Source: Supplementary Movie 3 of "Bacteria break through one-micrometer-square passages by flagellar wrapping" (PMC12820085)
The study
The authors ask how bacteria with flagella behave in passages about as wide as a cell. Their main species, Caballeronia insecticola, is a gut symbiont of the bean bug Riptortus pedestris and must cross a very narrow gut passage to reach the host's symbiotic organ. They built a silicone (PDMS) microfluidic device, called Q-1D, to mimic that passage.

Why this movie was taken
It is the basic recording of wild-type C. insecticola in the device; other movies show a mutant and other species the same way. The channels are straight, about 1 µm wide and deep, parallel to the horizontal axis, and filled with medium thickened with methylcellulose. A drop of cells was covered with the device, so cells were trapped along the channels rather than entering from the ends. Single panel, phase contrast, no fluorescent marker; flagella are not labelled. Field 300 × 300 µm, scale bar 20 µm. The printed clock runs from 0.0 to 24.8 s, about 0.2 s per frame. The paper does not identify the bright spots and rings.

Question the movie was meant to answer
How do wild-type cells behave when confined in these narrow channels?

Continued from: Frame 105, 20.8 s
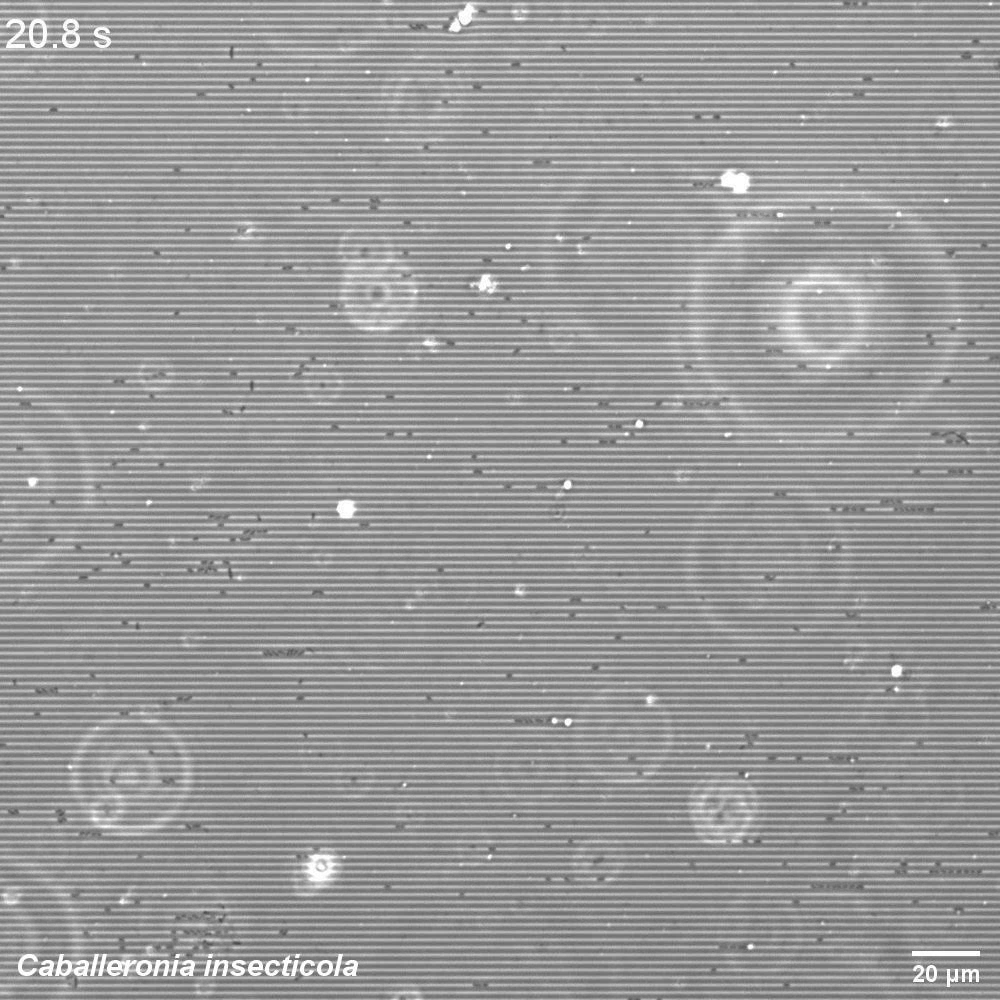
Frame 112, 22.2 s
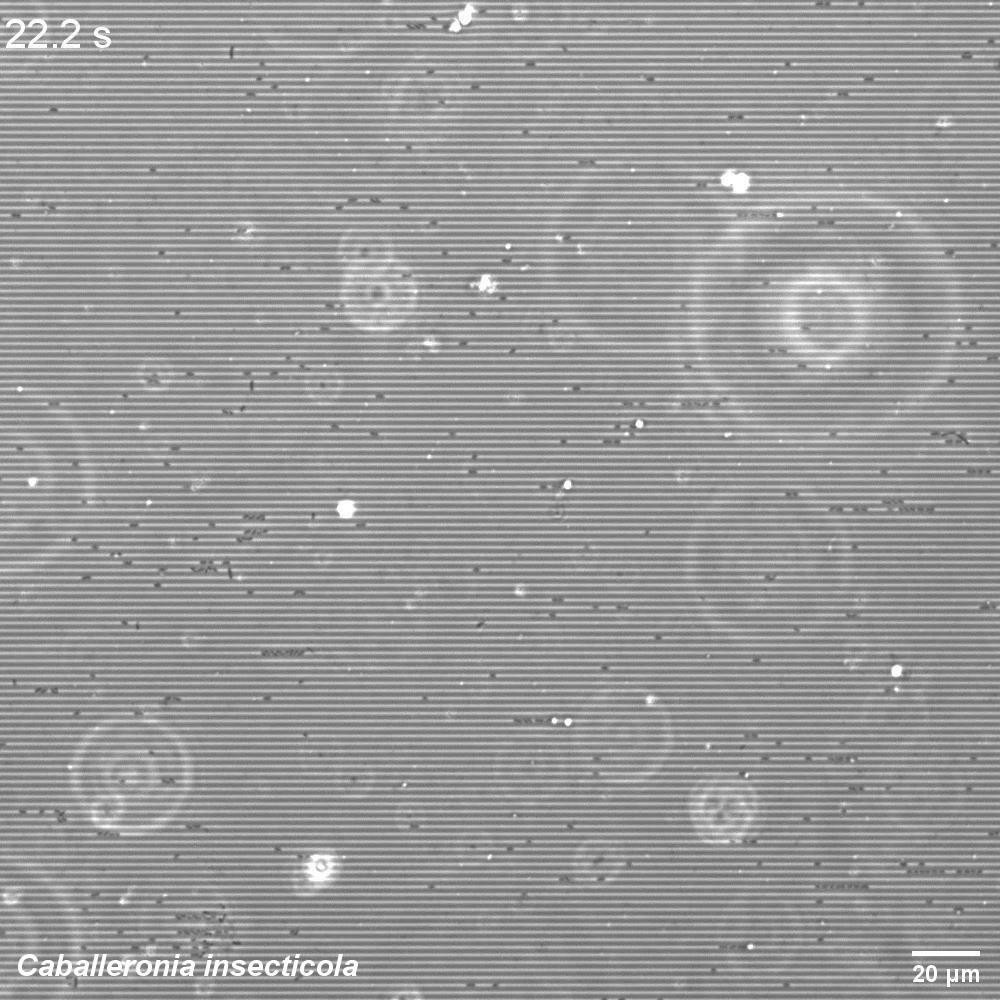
Wild-type cells show two-way traffic within single channels, as expected of cells that reverse. In the file whose rods had just crossed outward, the outer group holds while one rod crosses back, and the packed section lengthens from about 13 to 14 µm.

Elsewhere, two rods about 4 µm apart separate to roughly 21 µm, one going about 5 µm and the other about 13 µm the opposite way. The two had met head-on and slid along together before parting, and the faster one is now retracing its earlier path, so it has probably reversed. At a bright body, a lone rod that had been pressed there for about 4-5 s has backed off again by about 6 µm. At least twelve isolated rods turn in this interval; one swims about 5 µm and then 4 µm back with its stretch of channel to itself.

A lone rod swims about 20 µm up to the file beside the tangle, while the travelling head-on pair covers another 13-14 µm intact, near 10 µm/s, so thrust persists. Several packed files beside bright bodies barely change.

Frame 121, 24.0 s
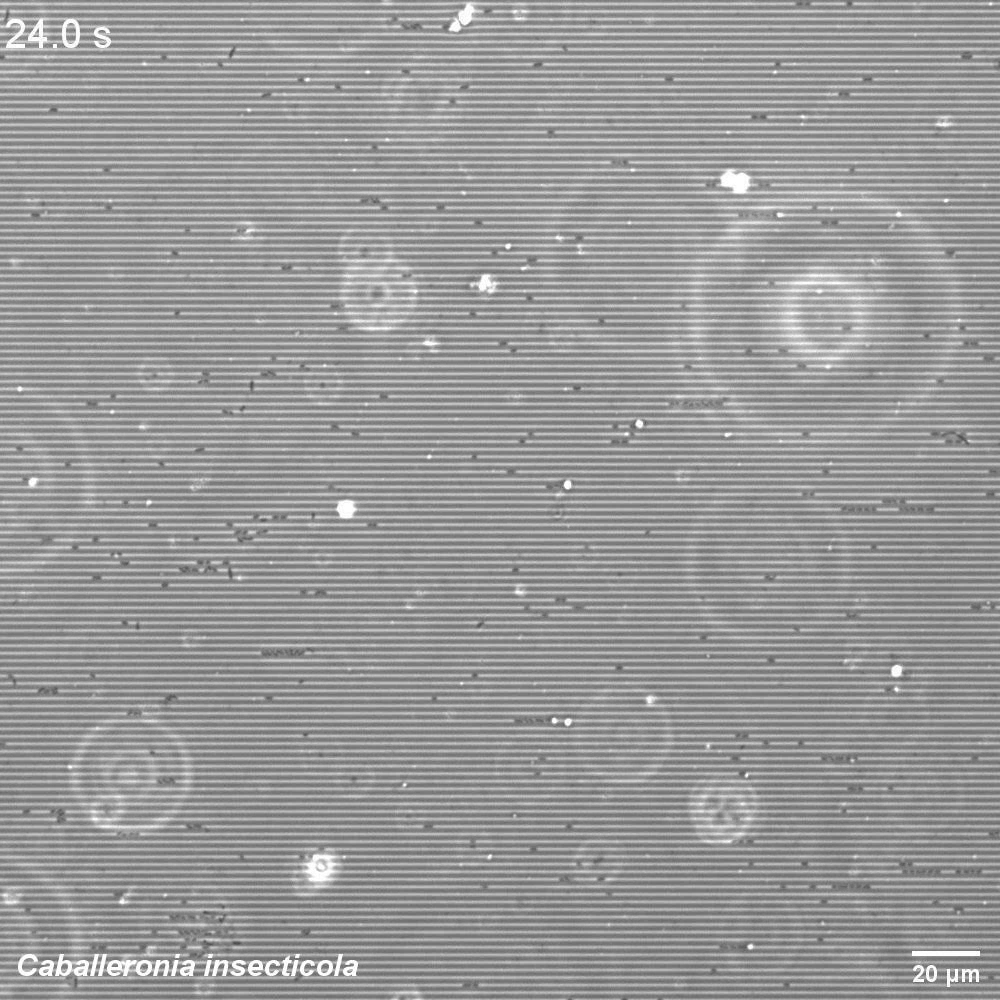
Wild-type cells return to a jam they had left: the file that began at about 17 µm closes up again. Its outer rods swim 12-14 µm back across the gap and pack against the end that never moved, restoring its length of about 16-17 µm. They had earlier moved out along the same path and cannot turn round, so motor reversal is the simplest explanation. In a second opened file the traffic runs the other way: the packed section shortens from about 14 to 11 µm while the outer rods gather into a file of roughly 11 µm.

Reversal by lone swimmers is equally clear. At least thirteen isolated rods turn in this interval; one runs about 7-8 µm and then 8 µm back. The rod that left the bright body is now about 17 µm away, repeating the trip it made earlier.

Jams elsewhere both gain and lose swimmers. A packed 16-µm file opens to about 20 µm as an end rod separates. Thrust persists to this point: an intact pair covers about 10 µm in 1.8 s, and the fastest lone rods cover 20-25 µm in opposite directions. The file against the other bright body is unchanged, so some blockages still hold.

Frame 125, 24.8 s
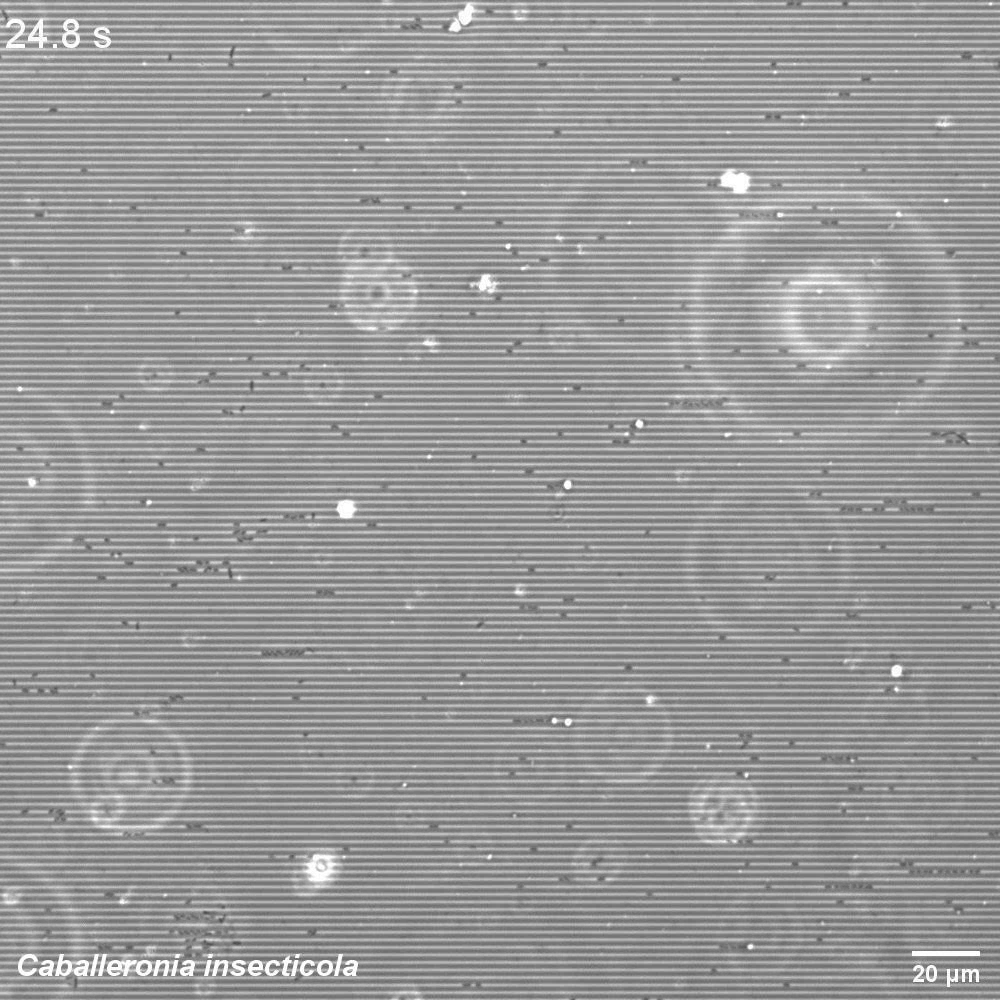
Wild-type cells end the recording still swimming and still reversing in single file, so confinement has neither stopped their motors nor locked most of them into permanent jams. The lone rod that left the bright body has turned, about 17 µm out, and is already 7 µm on its way back, its second such round trip. Another isolated rod swims about 3 µm and returns 3 µm within this 0.8 s.

Several rods swim about 5 µm and bunch some 3 µm short of a rod lying across the channels, which may be acting as a barrier. Elsewhere, a compact file opens from about 5 to 10 µm as rods leave one end, and another near the tangles strings out to about 12 µm. In one opened file, outer rods that had just regrouped split again, with one or two shifting about 3 µm back into the gap. The file that began at about 17 µm stays closed at its original length.

One intact pair travels about 5 µm in 0.8 s, near 7 µm/s. The file against the bright body remains packed. Flagellar wrapping cannot be judged without a label.

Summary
Wild-type *C. insecticola* cells remain motile in passages about one cell wide, swimming back and forth along the channel axis throughout the 25 s. Neighbouring cells move in opposite directions, which points to their own motors rather than flow. Moving lone rods typically swim at 3-7 µm/s, the fastest near 14 µm/s or more, with no decline by 24.8 s. Roughly two in five lone rods hardly move.

Lone rods reverse often. I counted about 390 turns, each with at least 2 µm of travel either way and no other cell within 10 µm, roughly one per 8 s of tracked swimming. Of 52 moving rods followed for 20 s or more, 44 reversed. The channel leaves no room to turn the body round, so these are probably motor reversals.

Because cells cannot pass, swimming also produces traffic. Rods close into a file against a bright body by 5.4 s and are still packed there at 24.8 s. Opposing swimmers meet end to end at 15.2-16.2 s; one such pair has backed apart by 17.6 s, while another slides off as a unit by 19.0 s. The file that began at about 17 µm spans roughly 37 µm at 19.0 s, then its original length in the same place from 24.0 s. Persistent swimming, blockage and reversal could explain these jams without adhesion.

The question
The movie clearly shows that many wild-type cells swim in the narrow channels, in both directions, alone and in files, and that they can back out. A lone rod presses against a bright body from 4.0 s, has withdrawn about 17 µm by 9.4 s, returns by 11.2 s and repeats the trip at 21-24.8 s. A rod leaves the tangle's file near 9 s, turns about 42 µm out at 12.4 s and has rejoined by 15.2 s.

In the authors' matching movie of a Δ*cheA* mutant, virtually no cell moves. This suggests that the wild type's motion needs chemotaxis signalling, probably the ability to switch its motors, although one movie cannot rule out a poor preparation. This recording itself cannot show how flagella are arranged. In the authors' labelled example from the same type of device, a moving wild-type cell carries filaments around its body, while a Δ*cheA* cell with a trailing bundle barely advances. Nor does this movie show how cells enter, or whether confinement changes their speed.

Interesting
1. Rods of one- or two-cell length move at similar speeds (typically 4.4 and 3.3 µm/s when moving), but files of 6-9 µm move only about a fifth of the time, and longer ones mostly creep. Short files may share thrust, while long ones more often contain opposed, blocked or stalled cells. I am fairly sure of the speeds, less of the cause. Test: mix motile cells with labelled motor-dead ones.

2. Some jams act as temporary stores of live swimmers: rods leave, reverse in the open channel and return (9-15.2 s beside the tangle; 7.0-24.0 s in the 17-µm file). The trips are secure; their cause, probably motor switching, is not seen. Test: flagellar staining at high speed, and a mutant that swims but cannot reverse.

3. A swimming rod of about 4 µm, pinched in the middle, bows out of its channel at 11-12 s, tilts to 45 degrees by 12.8 s and lies across the ridge from about 16.6 s to the end. Cells can therefore leave the channel where the device probably seals poorly. The event is secure, the cause is a guess. Test: dyed medium imaged in depth, comparing tighter seals.

